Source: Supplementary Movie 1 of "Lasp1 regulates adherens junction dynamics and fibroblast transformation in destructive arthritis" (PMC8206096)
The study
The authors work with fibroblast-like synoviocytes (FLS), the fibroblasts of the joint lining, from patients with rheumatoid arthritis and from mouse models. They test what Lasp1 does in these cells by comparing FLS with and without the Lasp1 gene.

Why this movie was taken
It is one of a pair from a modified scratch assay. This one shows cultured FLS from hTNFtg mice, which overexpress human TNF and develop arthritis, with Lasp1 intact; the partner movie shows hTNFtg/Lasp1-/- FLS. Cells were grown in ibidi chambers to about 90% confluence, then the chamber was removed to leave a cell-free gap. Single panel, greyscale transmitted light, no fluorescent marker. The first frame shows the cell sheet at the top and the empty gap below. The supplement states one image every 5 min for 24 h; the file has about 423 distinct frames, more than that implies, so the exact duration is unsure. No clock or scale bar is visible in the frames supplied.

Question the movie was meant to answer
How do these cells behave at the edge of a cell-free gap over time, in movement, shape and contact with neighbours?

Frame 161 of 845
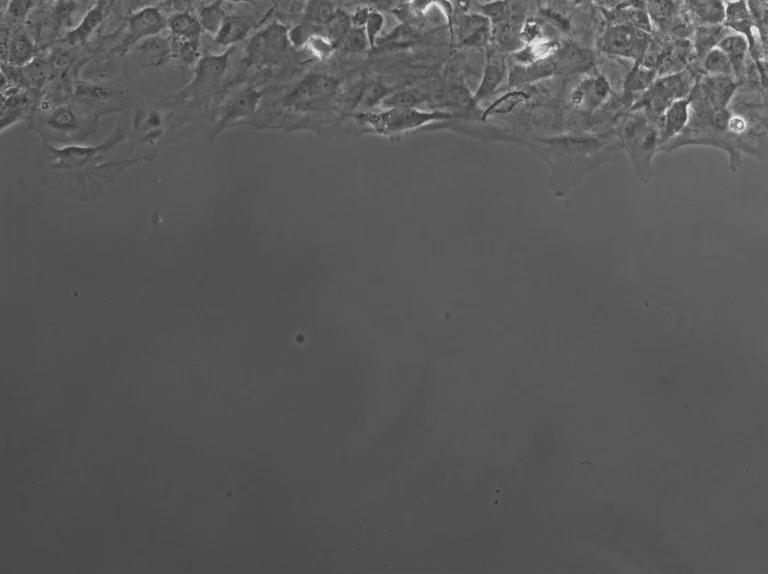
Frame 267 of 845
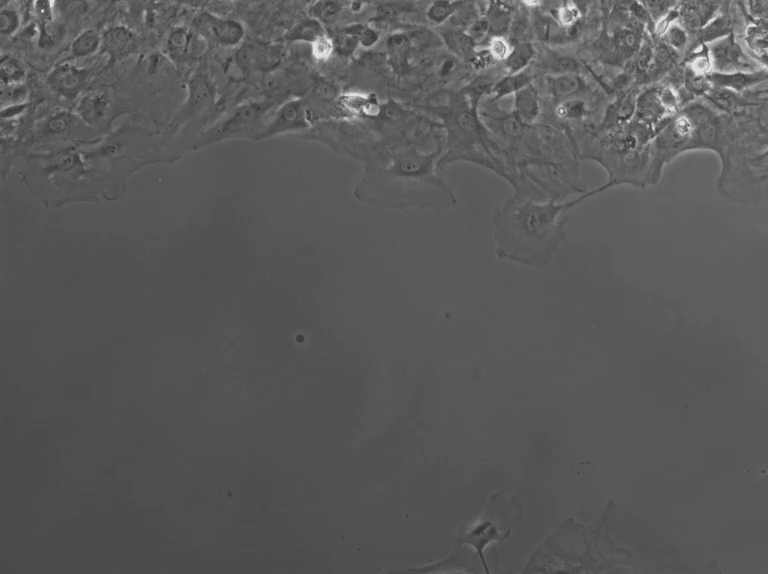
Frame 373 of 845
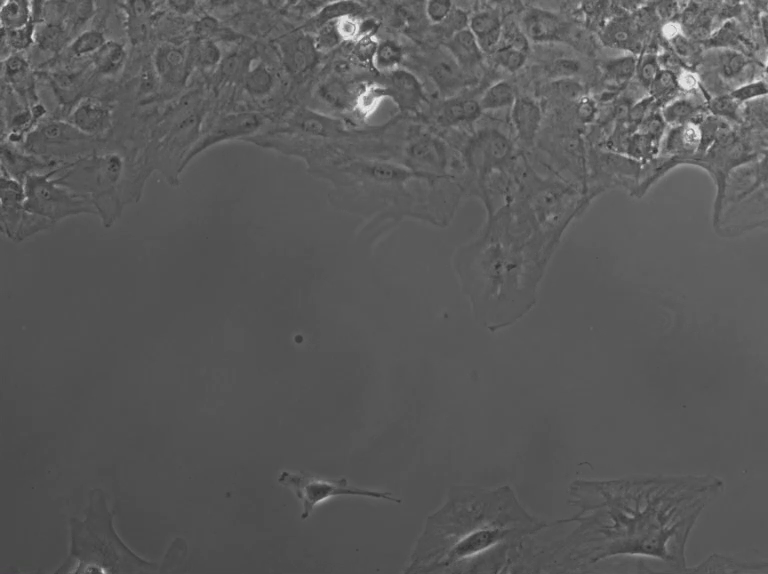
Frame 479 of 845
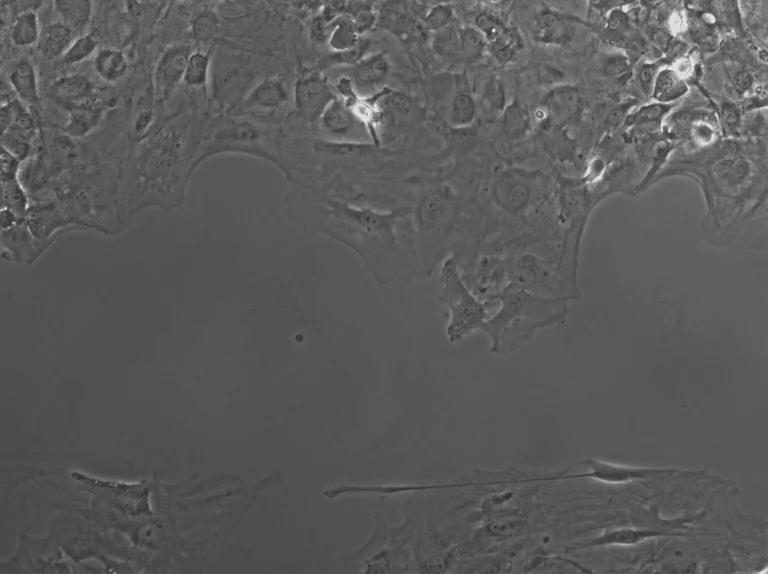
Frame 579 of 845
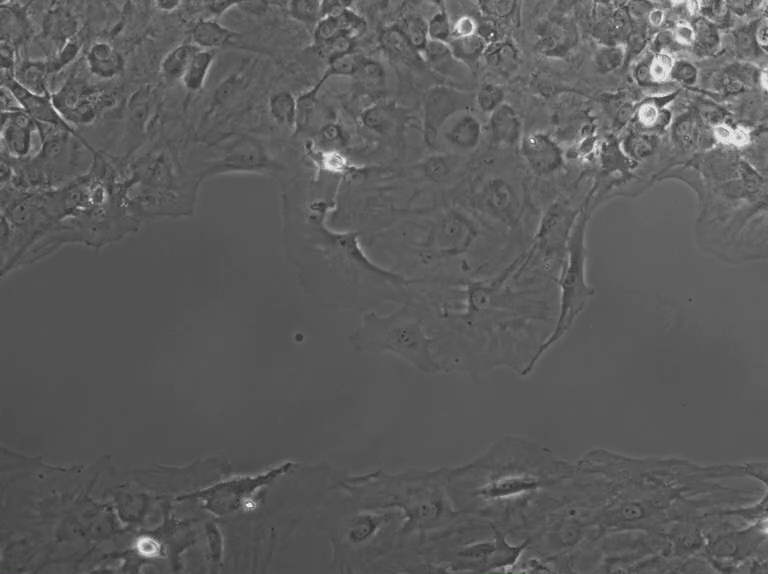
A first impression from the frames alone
Rounded or granular cells sit where the edge fails to advance. Seen: a non-spreading, phase-bright granular body appears near this border by about frame 97. From about 193 to 435 it lies almost directly behind the apex of the arc as the arc deepens. At the middle stretch a granular cell stretched along a stalled margin, and that margin broke outward after the cell rounded. A granular cell and then its daughters later sat behind the other large arc. The notes treat the arcs as an edge-tension problem and do not ask why poorly spread cells recur there. Inference: a border position held by a cell that does not make a lamella may seed an arc, which edge tension then keeps after the cell leaves. The reverse is also possible, with loose cells collecting where the edge is stationary. The arc outlasts the body, which fits seeding followed by maintenance but does not prove it.

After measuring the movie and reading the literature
Rounded cells rarely precede stalled wound-edge arcs
A rounded, bright cell does sit behind one stalled inward curve of a closing gap in a fibroblast sheet, but it moved there after the curve had formed, and across two movies such cells preceded inward curves no more often than chance.

Do poorly spread cells at a fibroblast border make the edge stall and curve inward? The decisive tests, removing a border cell and imaging the contractile edge, cannot be run on these movies, so this report is about position and order in time.

Counted over all lasting arcs, a bright body lay near the apex in the 48 frames before onset in 2 of 16 (1 of 7 main, 1 of 9 Movie 2), against 1.5 expected by chance. Advancing lobes, the control, had one in 5 of 25, against 3.1. Looser settings give 5 of 16 arcs against 7.6 expected. One setting leans the other way: 3 of 7 main arcs against 1.6, while main lobes score 4 of 10 against 2.6. The detector sees bright bodies only, and at least one arc it scores as empty had a haloed rounded cell behind it.

At the right arc, the case first described, a granular body is present from frame 1. During frames 97-193 the arc exists with its apex near x 700 while the body lies 34-38 px to the right, where the edge advances about 25 px against 10 px at the apex. The body shifts to the apex only at frames 209-241, and a nucleus beside it shifts too while the arc stays put. Spread cells lie between it and the edge. The arc did deepen most after that, chiefly because its right flank advanced.

The two parallels do not help. The middle margin was slow before the granular cell came, and a spread cell made the outbreak. The left arc formed along a flat cell; granular cells came close much later.

Some evidence goes against this reading. In Movie 2 a spread border cell is seen rounded at frame 67, a notch opens, and an arc is tracked until about 499, although a shallower concavity already lay beside it. In the main movie's first 75 frames the body abuts the end of an early concavity. Seeding of single arcs is therefore possible. In Movie 2, however, a refractile cell near the border sits behind an advancing cusp.

The best reading is that arcs are left between faster protruding cells, with edge tension inferred and rounded cells mostly passengers. Curvature-dependent edge behaviour is known in epithelia (PMC4510701), though recessed edges are faster there; non-adherent riders are known in keratocyte sheets (PMC8918985). Fig. 3d maps the front without discussing these cells. One field per genotype and 16 arcs cannot exclude a weak effect.

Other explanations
1. A border cell that fails to spread seeds the arc. For: in main frames 1-75 the body abuts the border at the right end of an early shallow concavity (apex near x 740); in Movie 2 a spread border cell with a lamella at frame 61 is rounded at 67, a notch opens, and the arc is tracked from 67 to 499, while the bright cell is gone from the rim by about 85-97. Against: 2 of 16 arcs overall (1.5 expected); the main body's position was overtaken by the edge; in Movie 2 a shallower concavity already lay to the left at frames 37-61, and the refractile cell near the border at x 400-420 sits behind an advancing cusp (29 px over frames 31-193, against 12 px and 20 px at the arcs on either side). As a rule about 0.08; possible for single arcs.
2. Loose cells collect where the edge is stationary. For: the body and the late granular cells reached arcs that already existed. Against: without the index body, the concavity at bright bodies is near the null. About 0.12 as a rule.
3. Geometric selection: a lagging edge stays near cells that do not move. The apparent excess shrinks from 22.8 vs -0.3 to 22.9 vs 9.3 when this is allowed for. It fits alongside the best explanation.
4. Imaging artefact. Unlikely for the body (under 0.03): tracked continuously, dust fixed, no near-identical neighbouring frames.

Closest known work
Nearest: PMC4510701 (opened). In epithelial gaps local curvature sets edge speed; protruding edges halt until neighbouring recessed regions catch up, and recessed edges carry continuous actomyosin cables. Same: smooth recessed arcs and protrusive lobes. Different: epithelium, and its recessed edges move faster, whereas these fibroblast arcs stay slow.
PMC12527913 (opened): crawling at convex and purse-string-like movement at concave epithelial edges.
PMC10482382 (opened): model in which line tension at a concave front builds an actin cable by positive feedback.
PMC6110746 (opened): followers behind the margin select leaders; about leaders, not stalls.
PMC8918985 (opened): non-adherent 'riders' and cell bridges with concave edges in keratocyte sheets; no significant speed difference for leaders with such followers. Closest on poorly attached cells.
No paper found in which rounded cells seed arcs. What is left as new: only the single Movie 2 event in which a border cell rounds and a lasting arc follows, which is one case without a test of cause.

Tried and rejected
A shift null with fixed body-edge distances gave an apparently strong association; rejected because the distance depends on the edge itself. My first statement that Movie 2 arcs form with no bright rounded cell was too wide: one of nine does. Template-matching flow behind the arc had low match scores and was not used. Front segmentation fails or includes the far edge late, so main-movie front counts stop near frame 630. The index body was linked as two overlapping tracks in a check and removed as a group. Apex positions near the right border in frames 49-81 depend on a body partly out of view.

